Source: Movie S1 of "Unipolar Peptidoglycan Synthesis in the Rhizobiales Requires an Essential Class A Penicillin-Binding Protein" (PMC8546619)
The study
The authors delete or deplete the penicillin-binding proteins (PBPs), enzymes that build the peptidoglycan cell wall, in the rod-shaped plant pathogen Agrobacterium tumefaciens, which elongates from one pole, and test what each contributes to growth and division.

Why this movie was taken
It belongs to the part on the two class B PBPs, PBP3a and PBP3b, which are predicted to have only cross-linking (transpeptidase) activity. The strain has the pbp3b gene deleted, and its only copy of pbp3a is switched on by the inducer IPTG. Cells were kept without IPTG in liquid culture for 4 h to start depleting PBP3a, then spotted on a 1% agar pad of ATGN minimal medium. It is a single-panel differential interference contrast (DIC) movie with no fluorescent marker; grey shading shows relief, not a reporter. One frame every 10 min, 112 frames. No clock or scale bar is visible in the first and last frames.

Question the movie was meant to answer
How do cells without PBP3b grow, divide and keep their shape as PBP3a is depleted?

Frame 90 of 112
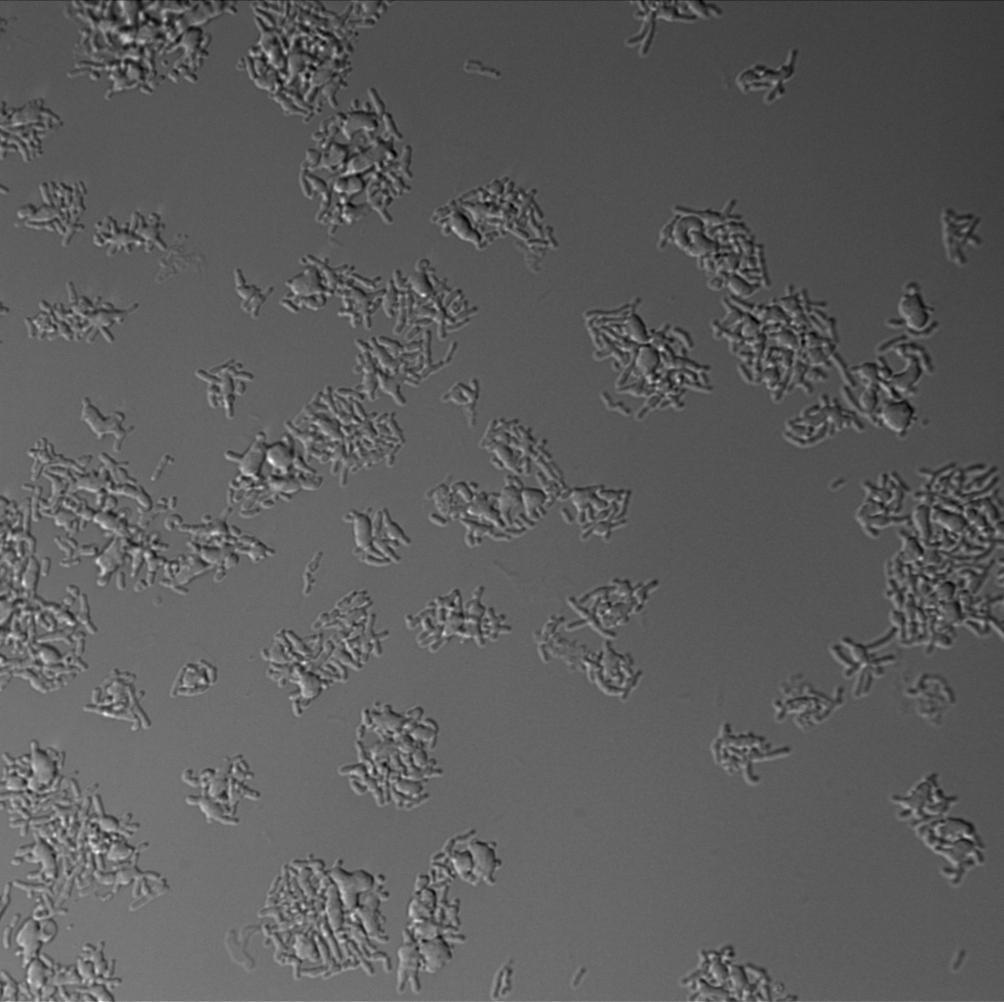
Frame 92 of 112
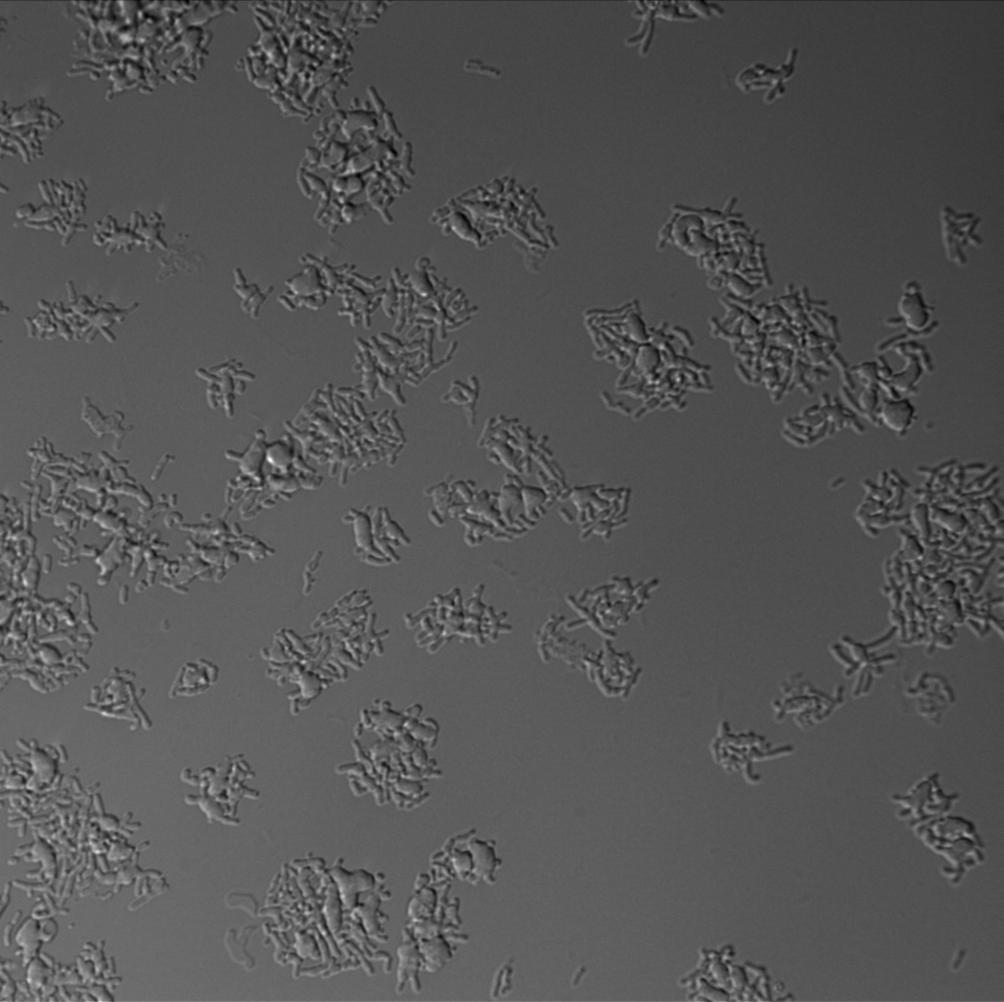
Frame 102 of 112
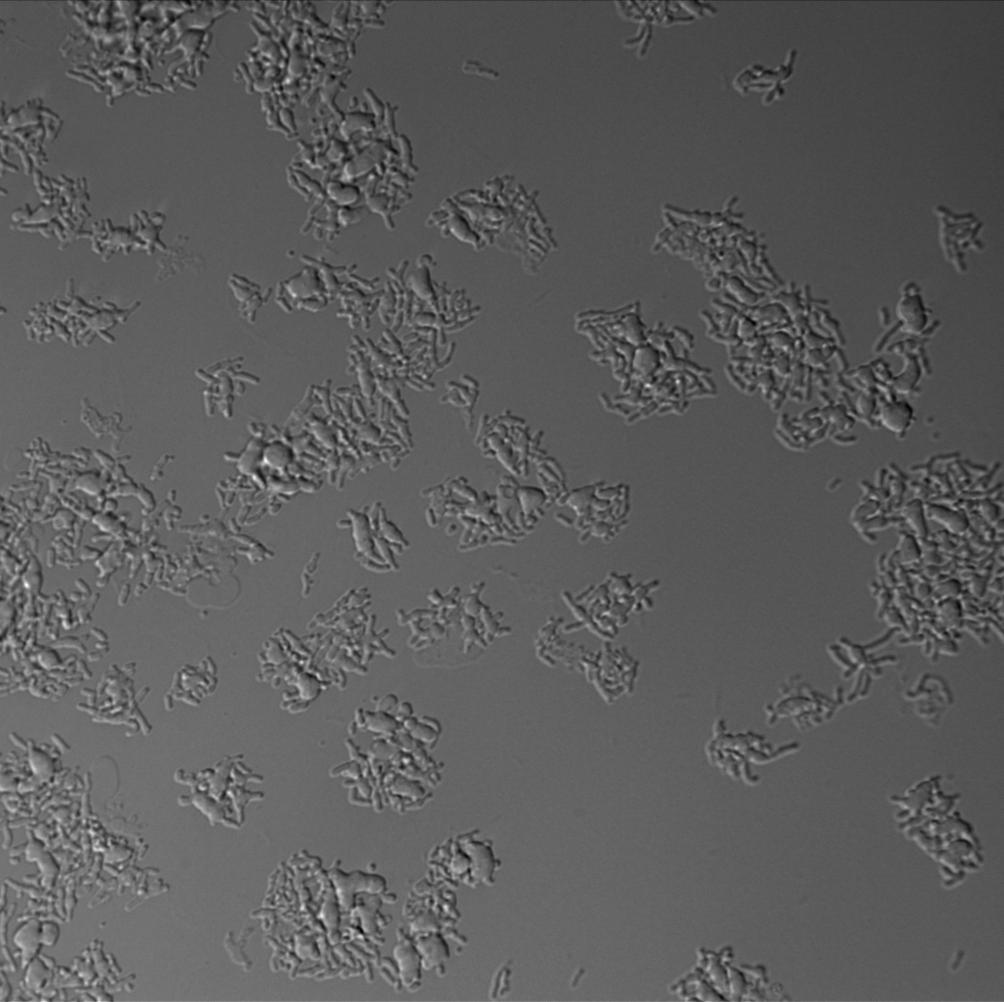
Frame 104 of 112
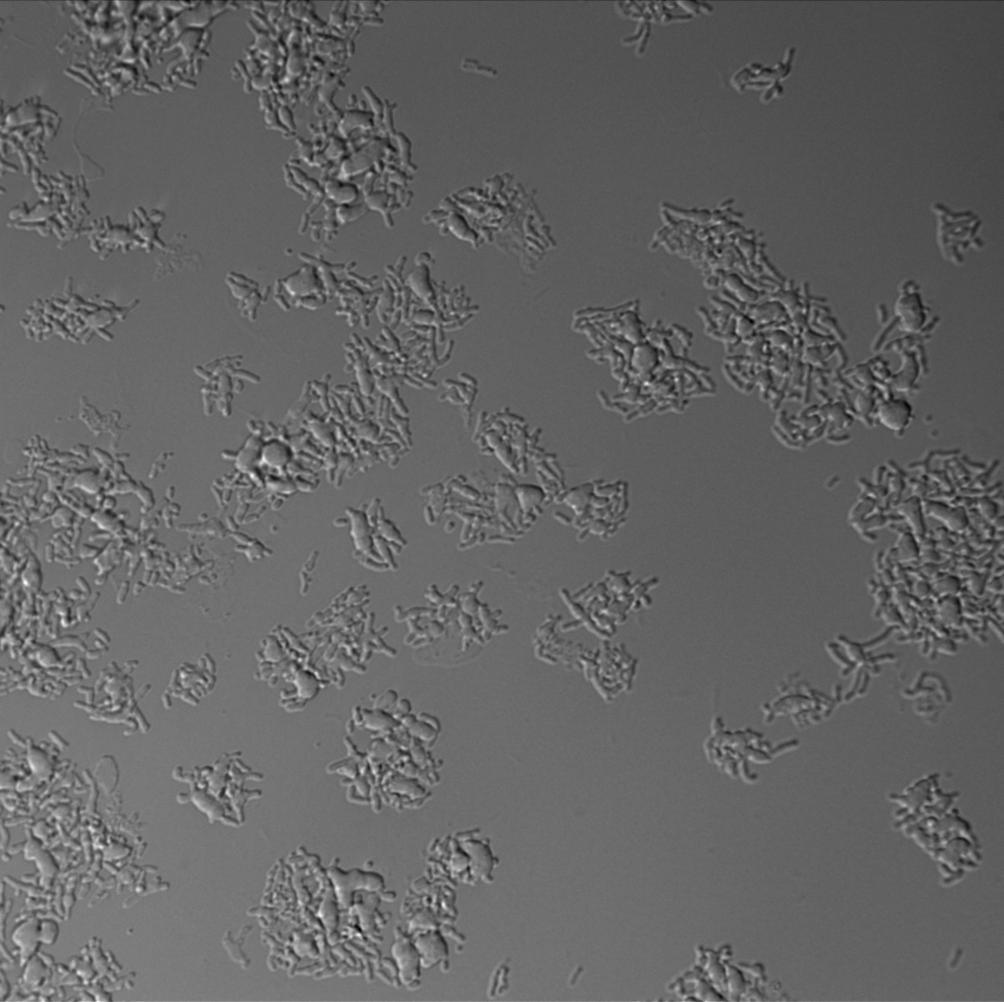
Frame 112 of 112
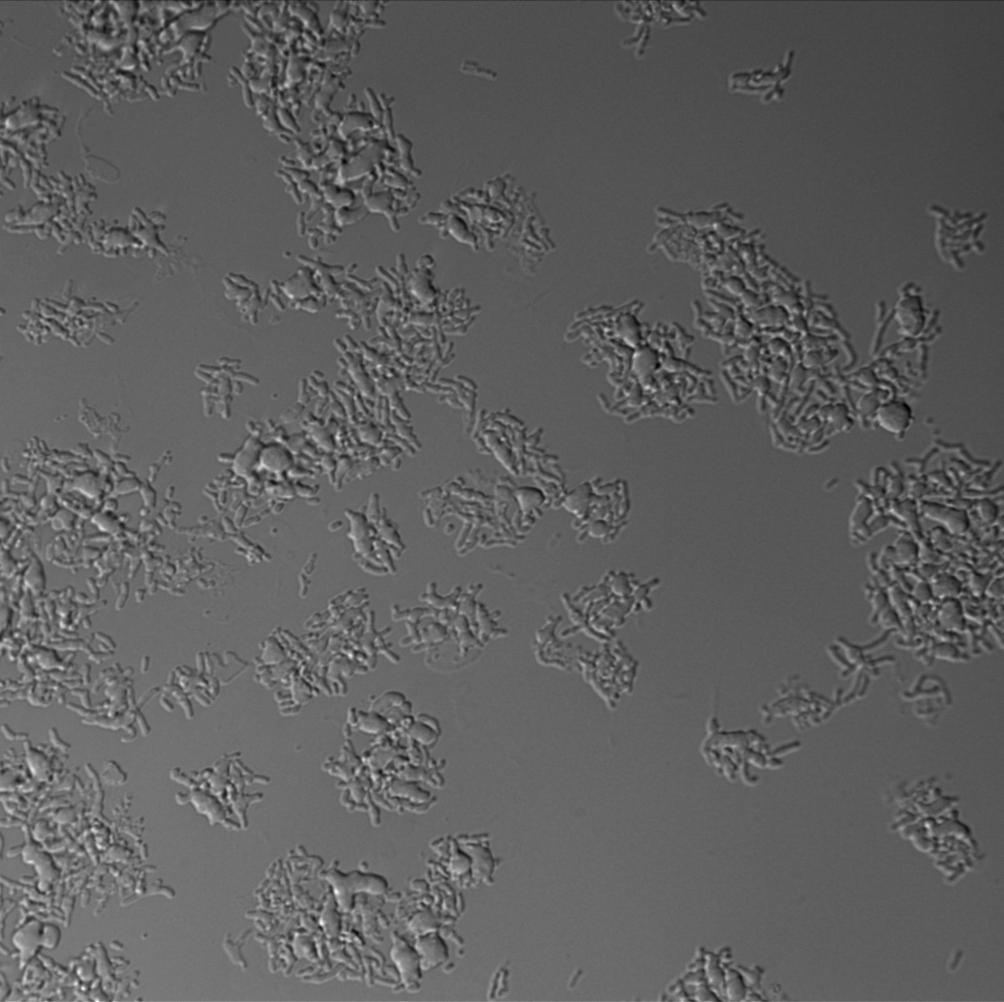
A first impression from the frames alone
Thin-edged loops appear within one frame step as adjoining cells lose relief; one widens and then vanishes. Seen: a loop appears in the same 10 min step as a neighbouring swollen cell fades. Another forms below cells going pale. A third grows from a small body that sat almost unchanged for about 40 min, widens, then is gone by frame 104. The loop above the lower-left colony instead narrows and shrinks. Inference: these may be membrane or outer envelope forced through wall breaches and swelling osmotically until rupture, like explosive spheroplasting. A halo edge of spilled cytoplasm or polymer is the main alternative.

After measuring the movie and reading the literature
Some bursting wall-defective bacteria leave thin-edged sacs
In one movie of Agrobacterium that cannot finish division, six faint, thin-edged sacs appeared beside crowded cells, and three of them appeared within the same ten minutes as a neighbouring swollen cell faded.

Agrobacterium cells without PBP3b and running out of PBP3a cannot finish division. They branch, swell in the middle and eventually burst; the paper says so and ends Fig. 2D with a pale ghost. The first reader saw something else late in the movie: faint loops beside fading cells. Those three loops are real. What makes them is not shown: there is no membrane or DNA dye, no osmotic test, no control movie of this strain, and frames are ten minutes apart.

Above the lower-left colony, a loop appears at frame 97 just as a swollen cell collapses optically. A second appears at frame 100 below another collapsing cell and stays to the end. These two coincide with the largest relief loss in 52 frames at their sites. The third, at the left group, is less clean: a small round body sits for about 40 minutes, then at frame 100 a two-lobed outline appears as the neighbour fades in stages. It widens while its rim weakens, then loses the whole rim by frame 104. The lower-left loop widens first and only later shrinks and wrinkles.

Searching the field, I found three more loops and one granular stream. None of those three loops has a detectable fading cell at its onset step, even with a wider search. So the link holds in 3 of 6. Crowding may hide the source, but it may also be that not all loops come from lysis. Conversely, five other fading sites show no clear loop.

Loop rims are mostly shaded like cells, and profiles across two young loops are roughly those of a flat filled object; two others were unclear. Rims lasting hours and whole-rim loss suggest a skin, probably membrane forced through a wall breach, at about 60%. A viscous puddle of spilled contents is the main rival, at about 30%, and a film edge between pad and glass is possible for the two loops that bridge colonies.

The nearest work I opened shows that blocking division PBPs in E. coli gives membrane bulges that swell and burst, some of which stay stable after detaching. This is therefore a new case of a known kind, seen in one movie. What remains is that some sacs last two hours or more after the adjacent cell fades. One of six contracts and densifies, but a single case cannot show resealing. Membrane and cytoplasmic markers at seconds resolution, with and without osmotic support, would decide it.

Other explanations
1. Spilled cytoplasm, DNA or polysaccharide forming a viscous puddle without membrane, about 30%. For: outlines follow neighbouring cells; cell-like optical sign; F is a granular stream that fades in one step; E and G are tailed or angular and span gaps between colonies. Against: sharp rims for hours, rim lost all at once in A, wrinkling in B, stable round disc in A.

2. Water film or meniscus between pad and coverslip, about 10%, mainly for E and G, which span gaps and lack a detected fading cell. Against for A, B, D: onset with cell fading.

3. Focus, brightness, drift or frame artefact, under 2%.

4. An ordinary swollen cell: about 3% for the large loops, perhaps 30% for A's small disc before frame 100.

5. Osmotic inflation against continued inflow, rounding or squeezing: A and B widen, which fits osmosis or inflow. B's later shrinkage coincides with a neighbouring rod moving towards it at 103-104. Not separable here.

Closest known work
Nearest opened: PMC8372035. E. coli under cephalexin, which blocks division PBPs, forms membrane bulges that swell and lyse explosively; bulge lifetime about 3 min without osmotic shock; flow-detached bulges can stay stable. Same: division-wall block, protrusion, swelling, rupture, some stable sacs. Differs: species, drug, bulge before lysis, and no hours-long sac in the passages read.

What is left as new: only that similar-looking sacs occur in A. tumefaciens lacking both class B PBPs, some lasting 2 h or more after the adjacent cell fades.

- PMC8546619 (opened, source): reports swelling and lysis, not the sacs.
- PMC4834629 (opened): P. aeruginosa explosive lysis sheds membrane that re-forms small vesicles within seconds; endolysin-driven.
- PMC11527210 (opened by keyword): A. tumefaciens LD-transpeptidase mutants; no sacs in passages seen.
- PMC7264237, PMC7582836 (abstract openings only): enlarged spheroplasts.
- PMC5900048 (abstract only): FtsZ loss lyses A. tumefaciens.
- The paper's ref. 31 (FtsW/FtsZ depletion) was not found by search and not read, so it could already show this.

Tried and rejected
Measurements that went against the reading:
- Same-step relief loss near the loop: found for A, B, D, not for C, E, G (3 of 6), even with a wider window and looser threshold (E gives a negligible patch).
- A's drop at frame 100 is only rank 3 of 52 and stepwise.
- 0 of 5 other fading sites show a clear loop.
- D's rim trace barely exceeds the null maximum of 4.8 and only late; after frame 106 its trace jumps edges, so its areas are not used.
- Profiles of D and E do not support a flat filled sac.
- Contents conservation in B: rim product roughly level over 103-105, line integral not; claim dropped.

Other rejected ideas
- Frame, focus and brightness artefact.
- Automatic new-structure search: finds A, B, C, E, F, G but misses D and gives many border hits; a pointer only.
- Automatic relief-loss search: 9 hits including B and D, misses A; not a census, so no rate of loops per lysis.
- Shared onset at frames 100 and 104 in distant colonies: too few to claim a common trigger.

